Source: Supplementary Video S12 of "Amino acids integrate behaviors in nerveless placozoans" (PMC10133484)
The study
The authors film Trichoplax adhaerens (Grell's strain H1), small flat marine animals without recognised neurons or muscles that glide on cilia, and test how amino acids and ATP affect their locomotion and feeding.

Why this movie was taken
It belongs to the tests of glycine on locomotion on clean glass, without food. Several live animals crawl in a small glass Petri dish (52 mm) of artificial seawater, lit from the sides over a black background, so they appear bright; there is no fluorescent marker. The same dish is filmed in control and then with 0.3 mM glycine. Overlaid lines are the tracks of four example animals: pink in control, blue after glycine. One panel, 10X magnification, 600X time-lapse. Photos in the study were taken every 10 or 30 s; which interval applies here, and the exact time of glycine addition, are not stated. No clock or scale bar is visible in the supplied frames.

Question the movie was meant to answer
Does adding glycine change how the animals crawl, in speed or in the shape of their paths?

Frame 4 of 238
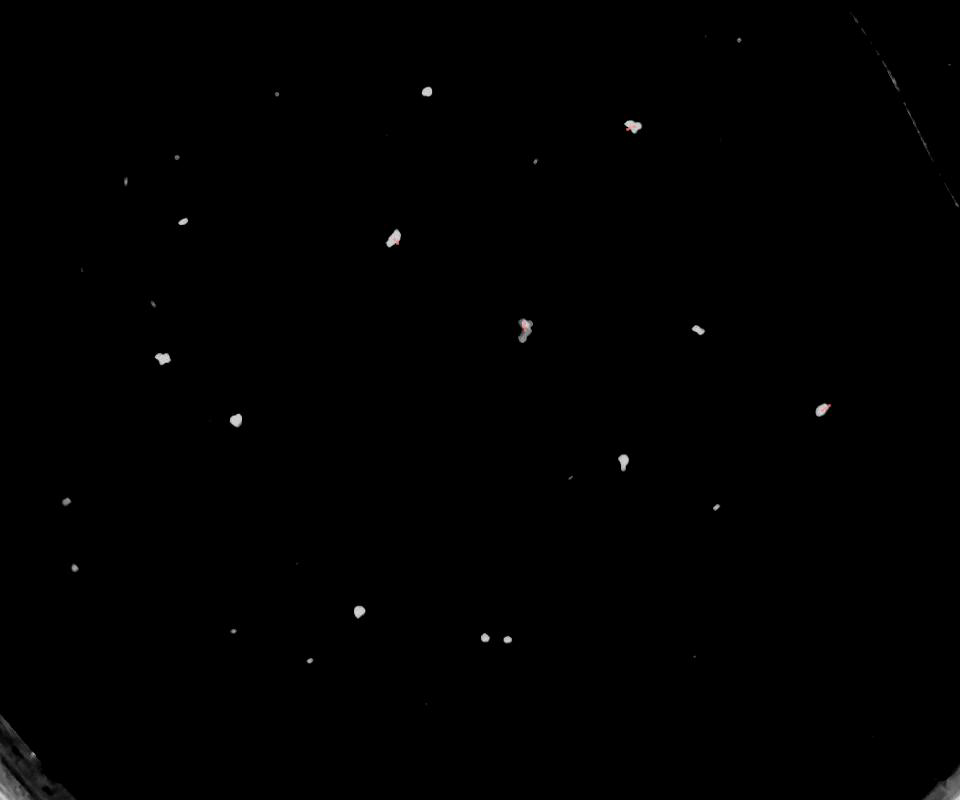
Each of the roughly fourteen larger bodies is a whole *Trichoplax*, a flat animal made of two epithelia around a layer of fibre cells. From other work, the lower epithelium carries the cilia that move the animal over the glass, along with gland cells whose mucus helps it stick and glide and lipophil cells that release digestive material (PMC6737977). There are no recognised neurons or muscles, so the direction of travel depends on how thousands of ciliated cells, each able to beat in any direction, come to agree (PMC10089153). Elastic coupling between neighbouring cells, secreted peptides and small transmitters are likely routes, while contractile epithelial cells help change the outline.

Glycine could act as a food cue or as a signal between cells. The test is whether 0.3 mM changes ciliary drive, seen as speed, or coordination and steering, seen as path shape. With no algae on the glass, feeding pauses should not confuse the result.

The dish is now in the control state. The animals are spread out, mostly singly, and nearly all are small, bright and compact. Thick tissue scatters more of the side light, so most are probably folded or contracted; the central animal is broader and dimmer, so it is already partly spread. The four tracked animals carry only very short control paths, so neither speed nor turning can be judged yet. The faintest specks may be small fragments or debris.

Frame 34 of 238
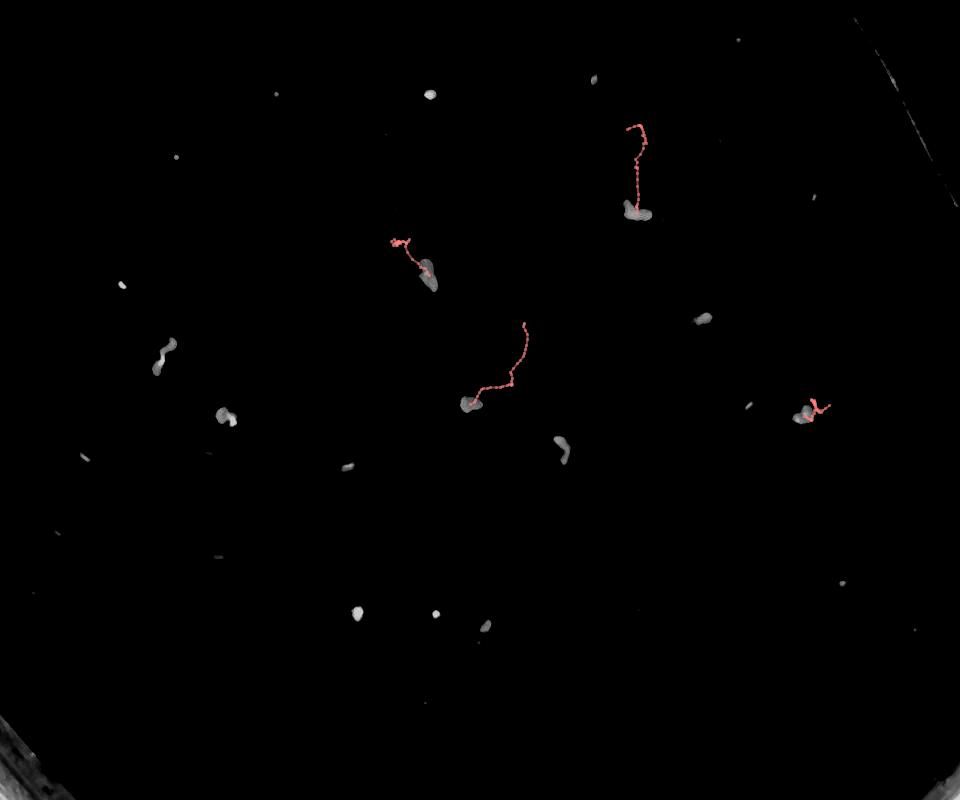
Many of the animals are unfolding onto the glass, and this probably gives the cilia of the lower epithelium the contact they need to move the body. Three of the four tracked animals more than double their outline while their brightness falls by about a quarter to two fifths. Thick, folded bodies scatter more of the side light, so the change from small and bright to broad and dim reports flattening.

Locomotion is tied to this change, but not in one fixed order. The central tracked animal, already partly spread, sets off first and hardly changes size. The one above and to its left jitters in place, spreads, and only then leaves. The uppermost instead travels while it spreads, covering nearly half its distance before it is even half flattened. The fourth spreads early but still wanders locally, so flattening alone does not ensure directed travel. Several compact, untracked animals have hardly moved.

The paths are runs joined by kinks, and the uppermost animal now travels broadside, as expected if ciliary beating can realign without a fixed front. All tracks are still control, so this settling-in, before any glycine, complicates the speed baseline.

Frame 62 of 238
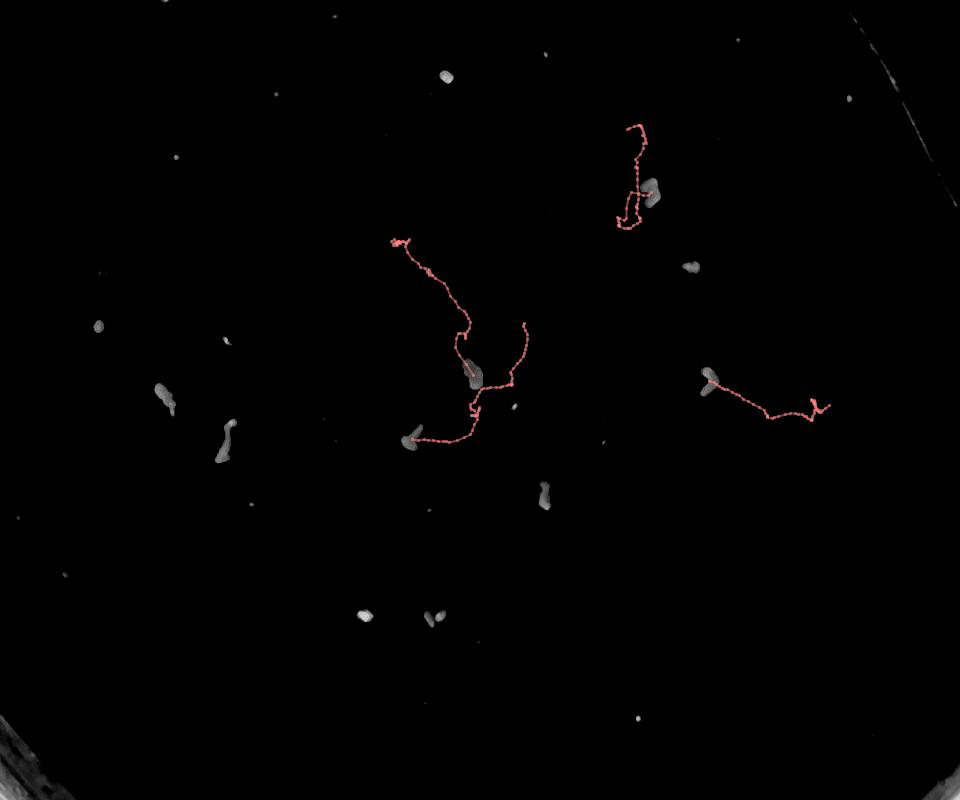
The tracked animals alternate between directed runs and pauses in which the body seems to choose a new heading. The uppermost shows this best: it stretches into a bar across its path and nearly stalls, shifts toward one end, then doubles back and crosses its own track. Its two ends were probably pulling apart, with cilia beating in different directions, until one group prevailed and the rest realigned. Contraction of epithelial or fibre cells could also have reshaped it.

The central animal shuffles in place before running off on a new heading, while its upper-left neighbour runs, kinks sharply and turns. The fourth leaves its local wandering for a long, fairly straight run, so its earlier lack of progress was temporary. Near the bottom, another small animal crawls up to a compact one until their outlines join, and the compact one flattens only after they have come apart again; touch could have triggered this, although other animals flattened alone. A larger one nearby stays compact and almost still.

All tracks are still control, so sharp turns, reversals and pauses occur without added glycine; any glycine effect must exceed this variation.

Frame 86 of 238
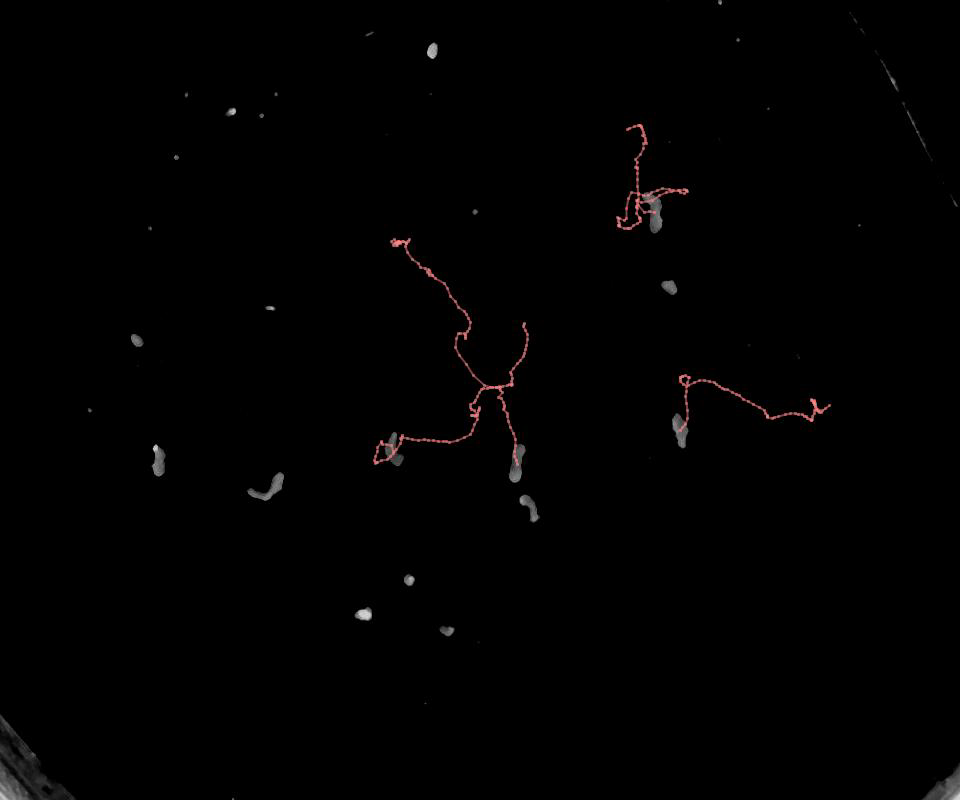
The tracked animals keep re-choosing direction, and steering goes with reshaping of the body. The uppermost stretches into a bar along its path, then returns almost along the same line before bending away, so its trailing end becomes the leading one. With no fixed head, this probably needs only ciliary beating to realign, not a body turn.

The fourth animal bunches up, makes a tiny loop, then elongates and runs off at nearly a right angle. The central one turns back and closes a wider loop. Its upper-left neighbour briefly overlaps the central animal's old path but soon leaves on a fairly straight run, giving no sign of lasting trail-following.

The small pair near the bottom separates, so their closeness was a passing encounter. The compact animal at the top shifts slowly while still bright, suggesting that full spreading helps but is not essential for crawling, unless it drifted. All this remains control behaviour, so loops and reversals alone cannot be credited to glycine.

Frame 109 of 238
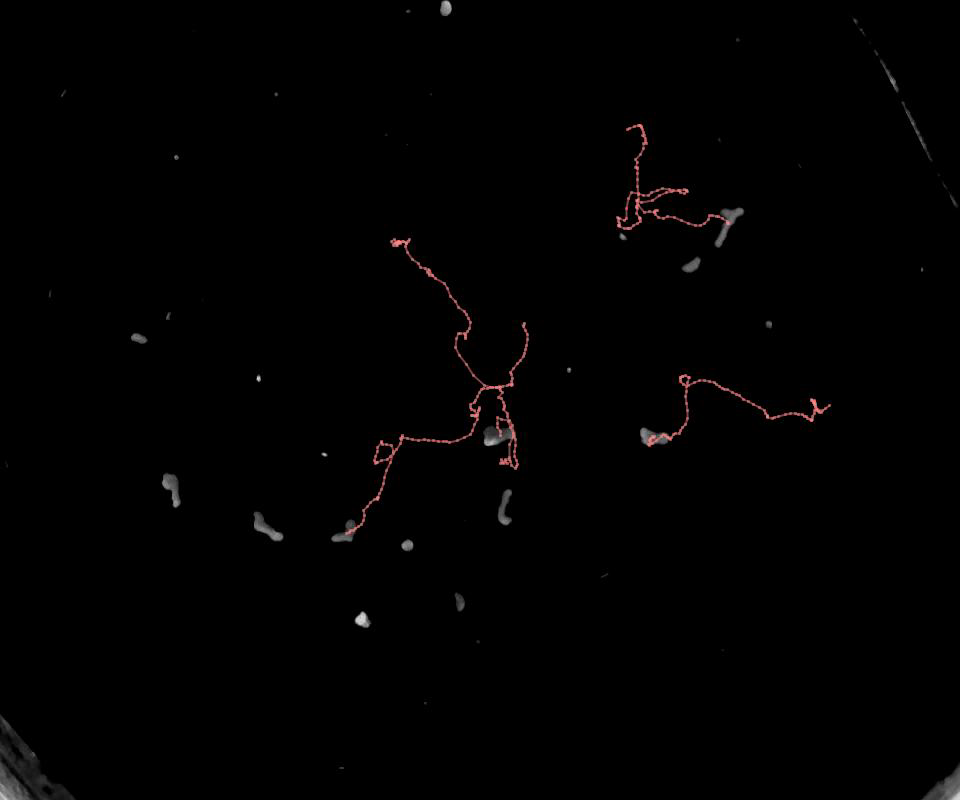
A neighbour may be steering one of the tracked animals, but the turn begins before the two bodies touch. The central animal's upper-left neighbour runs toward an untracked *Trichoplax*, stops short while a narrow gap remains, and starts to back off. The untracked animal then pushes forward, and only now do their outlines join for several frames. After they part, the tracked animal stretches out and retraces its own path before veering off sideways, while the other moves into the space it left. A secreted signal, or water moved by the neighbour's cilia, could have reset ciliary beating at a short distance. Earlier reversals occurred without a neighbour, so coincidence remains possible.

The central animal leaves its loop on a fairly direct run, so looping was temporary. The fourth turns sharply and then nearly stalls, partly thickening as if folding or contracting. The uppermost passes close to a small untracked animal without turning back, crosses the glass, then draws out into a three-lobed shape, probably as regions pull in competing directions.

The compact animal at the top keeps shifting outward, while the bright one near the bottom barely moves. The tracks are still all control, so stalls and encounters add to the baseline variation.

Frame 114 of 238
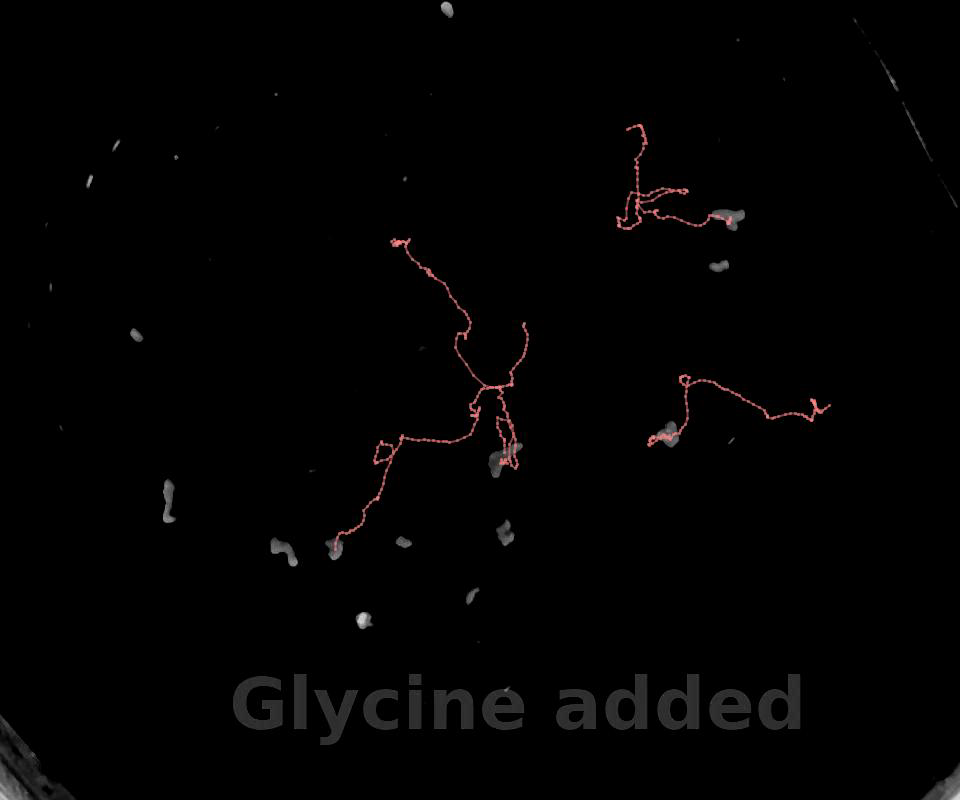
Glycine is announced only at the end of this interval, and the animals show no common response yet. They reshape and steer separately, most of these changes begin before the label appears, and all tracks still carry control points. No shared jump suggests that adding the solution pushed them, although the label may not mark the exact moment it reached them.

The uppermost animal draws in its long lobe and becomes a broad body with little net travel, so one of the competing regions has probably given way through contraction or realigned ciliary beating. The fourth spreads from its thickened state and edges back along its own path, so its stall was temporary.

The central animal's upper-left neighbour stretches and turns back toward the site of its encounter, which weakens the idea of lasting avoidance. The untracked animal there moves slightly away and bunches up. The central animal bends onto a new heading and also becomes more compact. These remain the baseline behaviours against which glycine must be judged.

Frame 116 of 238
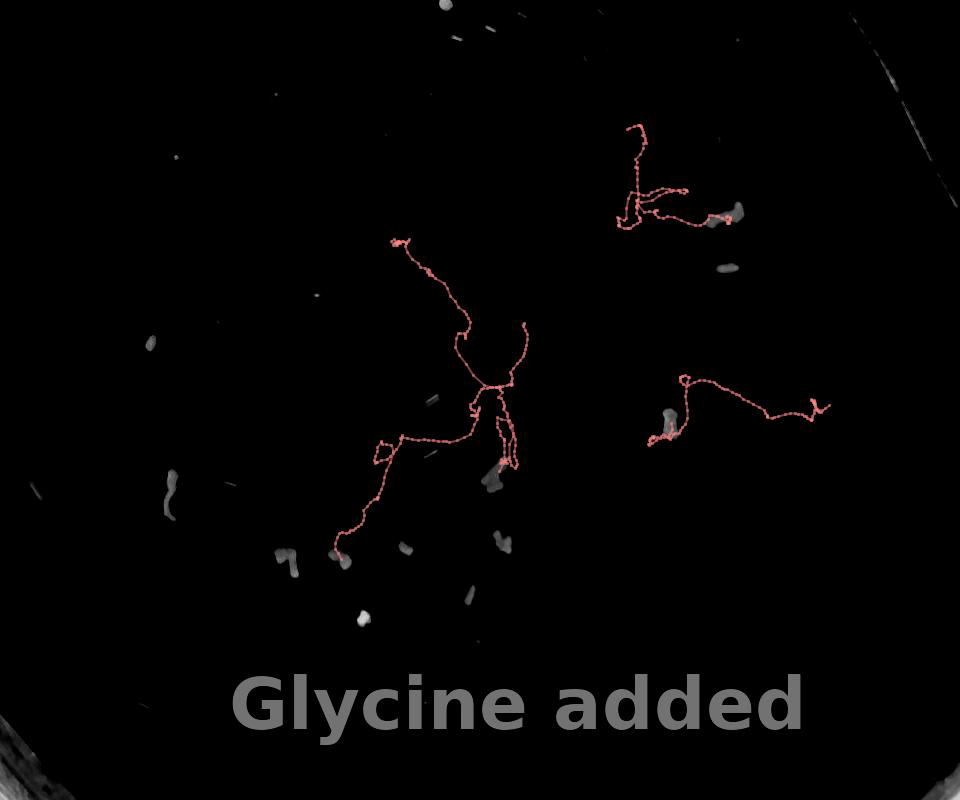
The animals still crawl and reshape independently, with no shared freeze, contraction or burst of speed as the glycine label fades in. The track points are still marked control, so this reads best as the end of the baseline.

The fourth animal gives up edging back along its path and draws out nearly at right angles to it, with its body leading into fresh glass. The central animal's upper-left neighbour pulls in the lobe lying along its old track, shifts away from it and pushes out new lobes. The uppermost lengthens at one end while the other narrows. In each, realigned ciliary beating probably moves one region while contraction or stretch reshapes the rest. The central animal bends onto another heading, while the bright compact animal near the bottom stays put.

Fast specks streak through the water, but they have been about equally common throughout the control, at roughly ten per photo. They are probably drifting particles or small swimmers, and they give no sign that adding the solution stirred the dish.

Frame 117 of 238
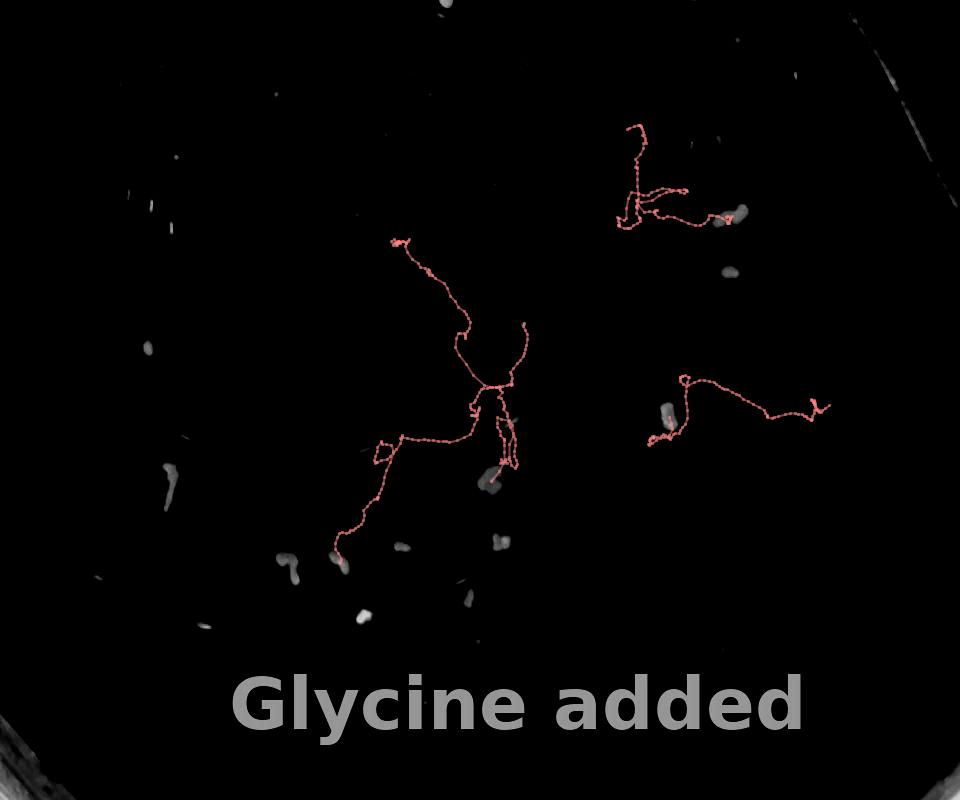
The animals carry on with the movements they had already begun, and none of them freezes or surges together, so a glycine response is still not visible. The tracks are still control, and one frame is too short to judge speed.

The central animal's upper-left neighbour draws its lobes into a broader, rounder body as it edges on. The fourth animal evens out its outline and keeps moving along its new heading. The untracked animal below the uppermost one shortens from a bar to an oval. Contraction probably pulls these margins in while cilia keep moving the body, and similar reshaping was already part of the baseline.

The animals show no common displacement, so nothing has pushed them and they are probably holding to the glass and moving under their own ciliary drive.

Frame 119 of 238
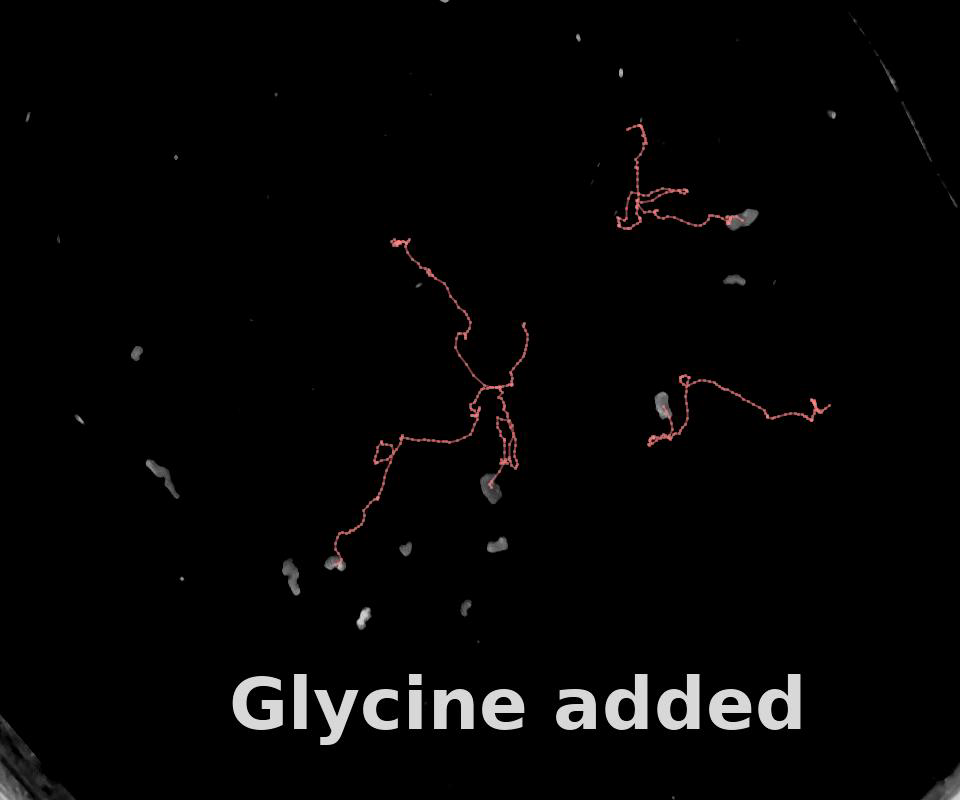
The animals are still crawling on independent headings, with no shared change in speed or shape that could be read as a glycine response. The tracks remain marked control, so the baseline is probably still running.

The uppermost animal resolves its two-lobed shape: its narrow trailing part draws in as the rest advances, so one region now seems to lead. The fourth continues along its new heading with little change in outline, as expected when most lower-epithelial cilia push the same way. The central animal does the reverse, nearly stalling as its long axis swings across its former path and it bunches into lobes. Its upper-left neighbour lengthens while edging forward.

The untracked animal below the uppermost stretches from its oval back into a curved bar, so its earlier shortening was brief and reversible. The bright animal near the bottom also lengthens slightly without travelling, which suggests that contractile reshaping can occur without net ciliary propulsion.

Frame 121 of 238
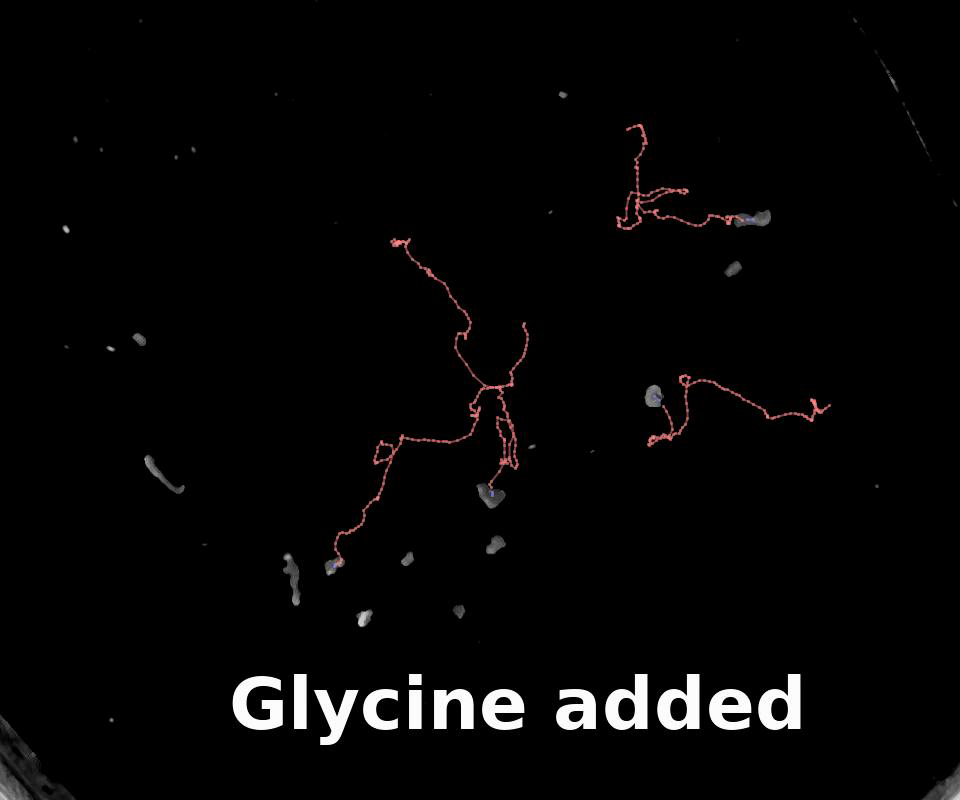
Glycine exposure has now begun by the authors' own marking: each tracked animal carries its first few glycine points. The animals still show no common response, neither freezing, contracting together nor surging. These points span only a step or two, too few to judge speed or path shape.

The uppermost animal draws out along its heading as it advances, probably because its leading region pulls ahead of the rear. The fourth keeps moving the same way while shortening from an oval to a rounder body. The central animal swings and pushes a lobe toward fresh glass with almost no net travel, whereas its upper-left neighbour broadens across its path as it edges forward. The untracked animal below the uppermost rounds up again, while a long one beside the central animal stretches further.

These opposite changes resemble the baseline. A delayed effect remains possible, since glycine must mix through the dish and any receptor-driven change in ciliary beating may take time to spread among cells.

